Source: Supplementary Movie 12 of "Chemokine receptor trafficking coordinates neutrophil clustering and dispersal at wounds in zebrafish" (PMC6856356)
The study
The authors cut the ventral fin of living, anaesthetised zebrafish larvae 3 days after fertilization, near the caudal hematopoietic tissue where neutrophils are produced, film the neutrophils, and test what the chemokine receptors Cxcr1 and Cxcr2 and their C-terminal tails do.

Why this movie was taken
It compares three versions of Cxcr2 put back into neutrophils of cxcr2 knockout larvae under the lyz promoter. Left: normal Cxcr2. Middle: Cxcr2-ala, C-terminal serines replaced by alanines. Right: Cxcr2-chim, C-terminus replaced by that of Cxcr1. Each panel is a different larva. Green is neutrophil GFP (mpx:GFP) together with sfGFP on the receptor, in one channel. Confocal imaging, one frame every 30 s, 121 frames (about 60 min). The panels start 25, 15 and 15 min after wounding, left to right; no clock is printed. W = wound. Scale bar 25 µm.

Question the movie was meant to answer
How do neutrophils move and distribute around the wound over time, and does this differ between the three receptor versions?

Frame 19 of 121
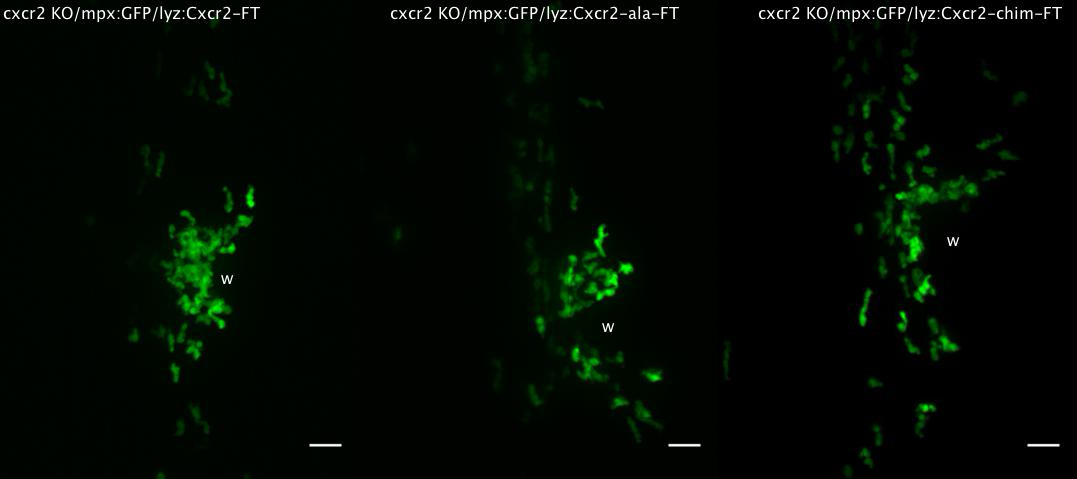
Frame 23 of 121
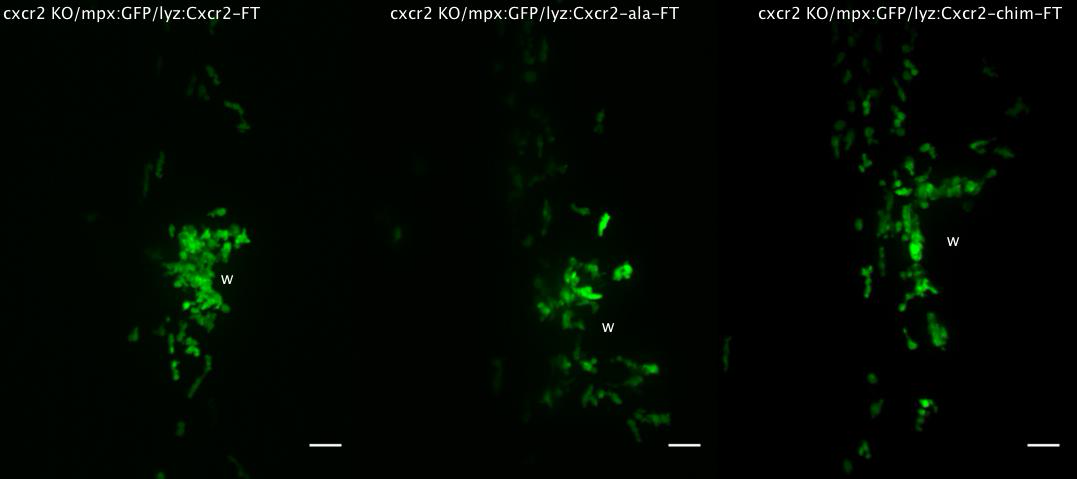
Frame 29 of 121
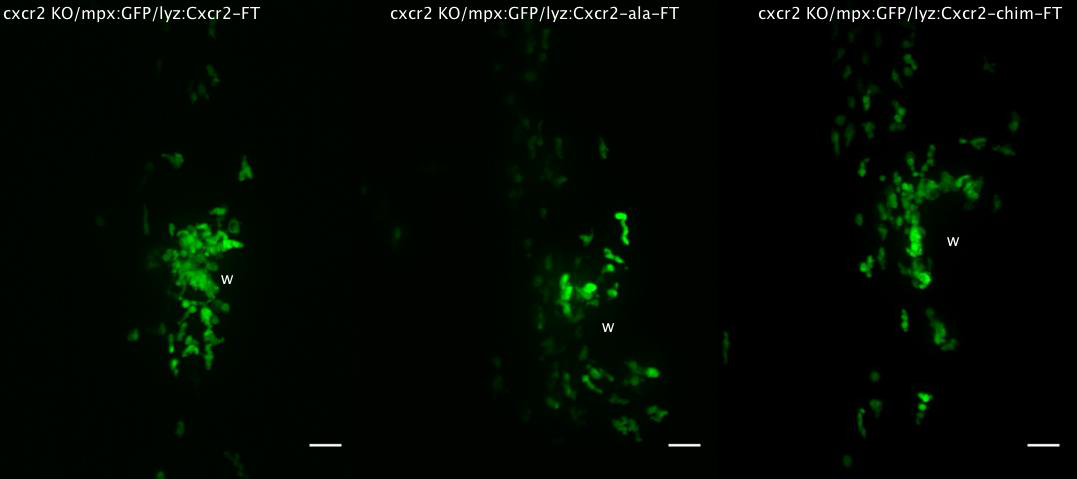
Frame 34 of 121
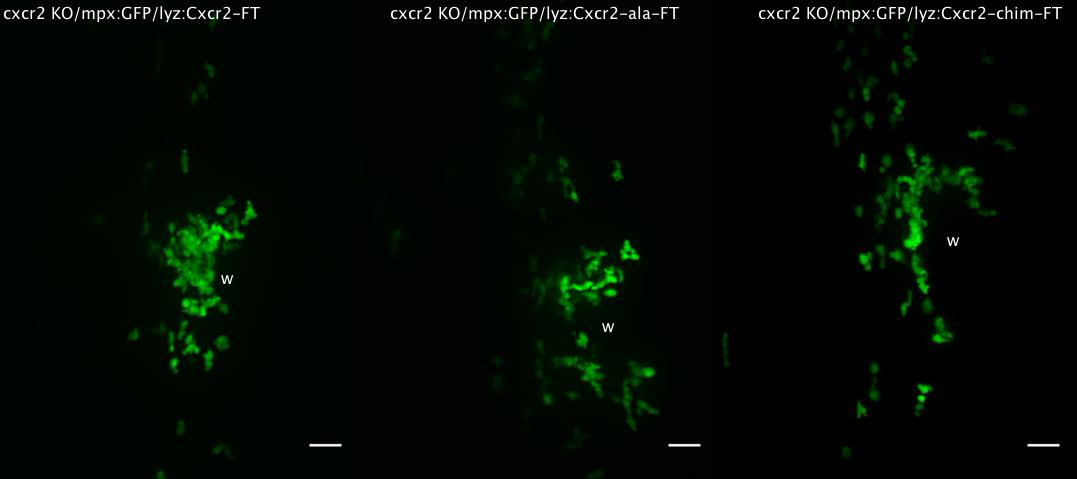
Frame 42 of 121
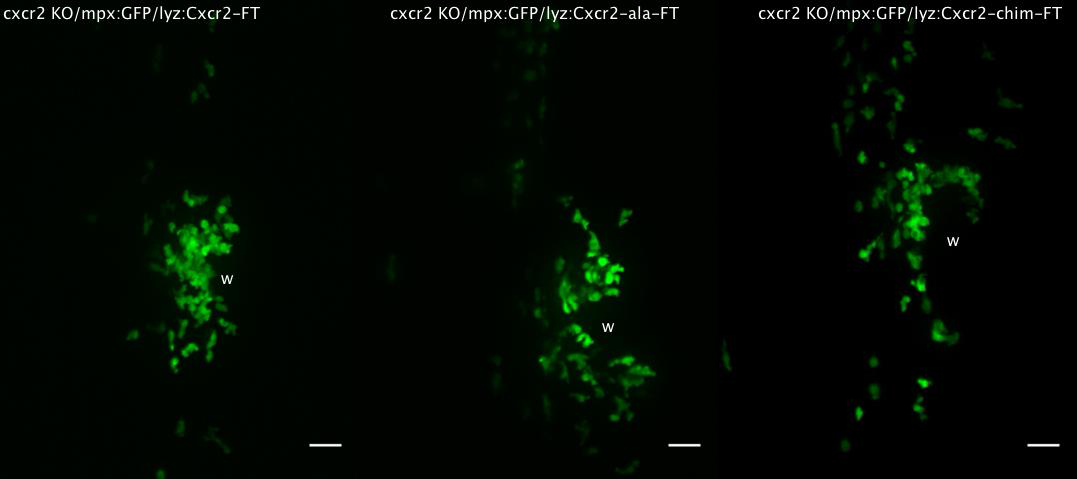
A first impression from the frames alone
A parked, rounded neutrophil marks the spot where a new sub-cluster later forms. Frames: one bright, compact neutrophil stays within roughly 5 µm of one spot from frame 19 to 35 (about 8 min) while cells around it stretch and crawl. From frames 38-49 neighbours gather within about 10-15 µm of the same place. By frame 49 a discrete clump sits there, separate from the inner part of the group, and it is still present at frame 64. The notes treat this as one group spreading and clumping and do not mention the early stationary cell. Established: in neutrophil swarming an early-arriving cell that stops, and sometimes dies, can seed a cluster by releasing attractants such as LTB4 or Cxcl8. Inference: this may be such a pioneer, which would make the second centre cell-made rather than fixed by wound shape. A local tissue cue that both stopped the first cell and drew the others is equally possible.

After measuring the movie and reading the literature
A paused neutrophil where a clump later formed
In one fish larva a bright white blood cell paused for about nine minutes at the outer end of a fin wound and a clump later sat beside it, but another cell had been at that spot before, neighbours arrived within minutes, and the spot then emptied, so there is no good evidence that this cell started the clump.

What cannot be tested comes first: this is one cell in one larva, without tissue outline, depth, death dye or attractant reporter, and none of the three other movies opened could test seeding.

After a fin cut, neutrophils sometimes swarm: an early cell stops and others gather around it. The first reader suspected such a founder in the Cxcr2-ala larva.

The parked cell is real. A bright neutrophil reaches the outer end of the lower wound arm at frames 16-18 and holds within a few micrometres from frame 21 to 38, about nine minutes. A clump is beside it by frame 49 and persists.

The founder sequence is not there. A dim neutrophil was at the same spot in frames 1-2 and near it again at frame 7. Two dim cells touch the bright one within two to three minutes of its stopping. From about frame 37 it stretches, which explains part of the apparent gathering. By frame 52 its spot is empty, and the clump lies 15-20 µm inward. Tracked neighbours show no net movement toward the spot while it is parked or after, although the same measure detects convergence on the knot in the normal-receptor larva. The later rise in fluorescence is middling among 39 bright stops in this larva.

Is the place itself special? Partly. Of 34 bright stops in the fin, 7 fall within 20 µm of the spot, against a median of 3 at 59 rim positions, and cells within 15 µm are slow (5th percentile). But within 10 or 15 µm the counts, 2 and 3, are ordinary. A clump would also slow cells, however it began. So a favoured stopping zone is my best reading at about 60%; its cause is untested, and chance in a crowded margin remains possible.

The source outlines neutrophils along both wound arms (Fig 5a) and plots cluster size, speed and reverse traffic, not cluster founding. The general idea is published: PMC8298094 reports a rounded, stopped pioneer at the swarm centre, with about 36 minutes before the first neutrophil joins, and PMC7372224 reports neutrophils decelerating on contact with necrotic tissue or clustered cells. This cell is at best a weak, atypical example, and nothing new is established. Tracking in the original z-stacks of several larvae, with a tissue outline and a death dye, would decide between founder, place and chance.

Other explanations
(a) The parked cell is a pioneer that seeds the clump, about 13%. For: it stops, rounds, neighbours join within minutes, and the clump is close. Against: earlier visitor, no measured inflow of tracks 8-50 µm away (+0.16 ± 0.22 µm/min frames 20-35; +0.05 ± 0.15 frames 36-50; the measure does find inflow to the WT knot, -0.59 ± 0.13), clump offset 15-20 µm, ordinary gain. (b) Chance overlap of a common kind of stop with a crowded margin, about 22%. For: 56 automatic stops of at least 6 min in this larva, and an ordinary count at 10-15 µm. Against: the 20 µm count and low speed. (c) Overlap of cells at different depths as the whole account, about 5%; cannot be tested in the projection. Bright versus dim may be transgene level or depth (inference).

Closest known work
Nearest: PMC8298094 (opened, passages). Zebrafish tail-fin wounds: a single pioneer stops, rounds and becomes the swarm centre; the initiation phase lasts 36 ± 7 min. Same: a rounded stopped cell before a cluster. Differs: here neighbours join in 2-3 min, the cell does not stay at the centre, and another cell came first. PMC7372224 (opened, passages): neutrophils decelerate on contact with necrotic tissue or clustering neutrophils, clusters amplify LTB4 production, and mechanical fin wounds cluster less and more variably; compatible with tissue-made or cell-made stopping. PMC6856356 (source, opened): clusters and occupied wound area, no founder analysis. Left as new: nothing established.

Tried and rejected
Results against my own reading: stop counts at 10 and 15 µm are ordinary (73rd, 71st percentile; rate per detection 84th, 83rd). Bright stops in ala gained slightly more nearby signal than moving-cell sites (median 4.5 vs 0.0, p=0.14), and in chim 0.2 vs -1.9 (p<0.005); WT showed none (p=0.81). The sign would fit seeding, but controls are sites of cells that move away, which biases them downward. Within 8-30 µm, approach toward the spot appears before the bright cell parks (-0.52 ± 0.14, frames 1-20, only 10 steps) and not in frames 21-50 (-0.01 ± 0.14). sem treats steps as independent. Automatic stops include resident cells and track swaps, so counts are approximate. Cell death: no burst or fragments seen; disc signal is 12,000-21,000 in frames 19-49 and about 4,700 at frame 52 as the elongated cell retracts inward; no death dye, so not excluded. Movie 8 wounds at higher zoom: no isolated founder evident by eye, not tracked.

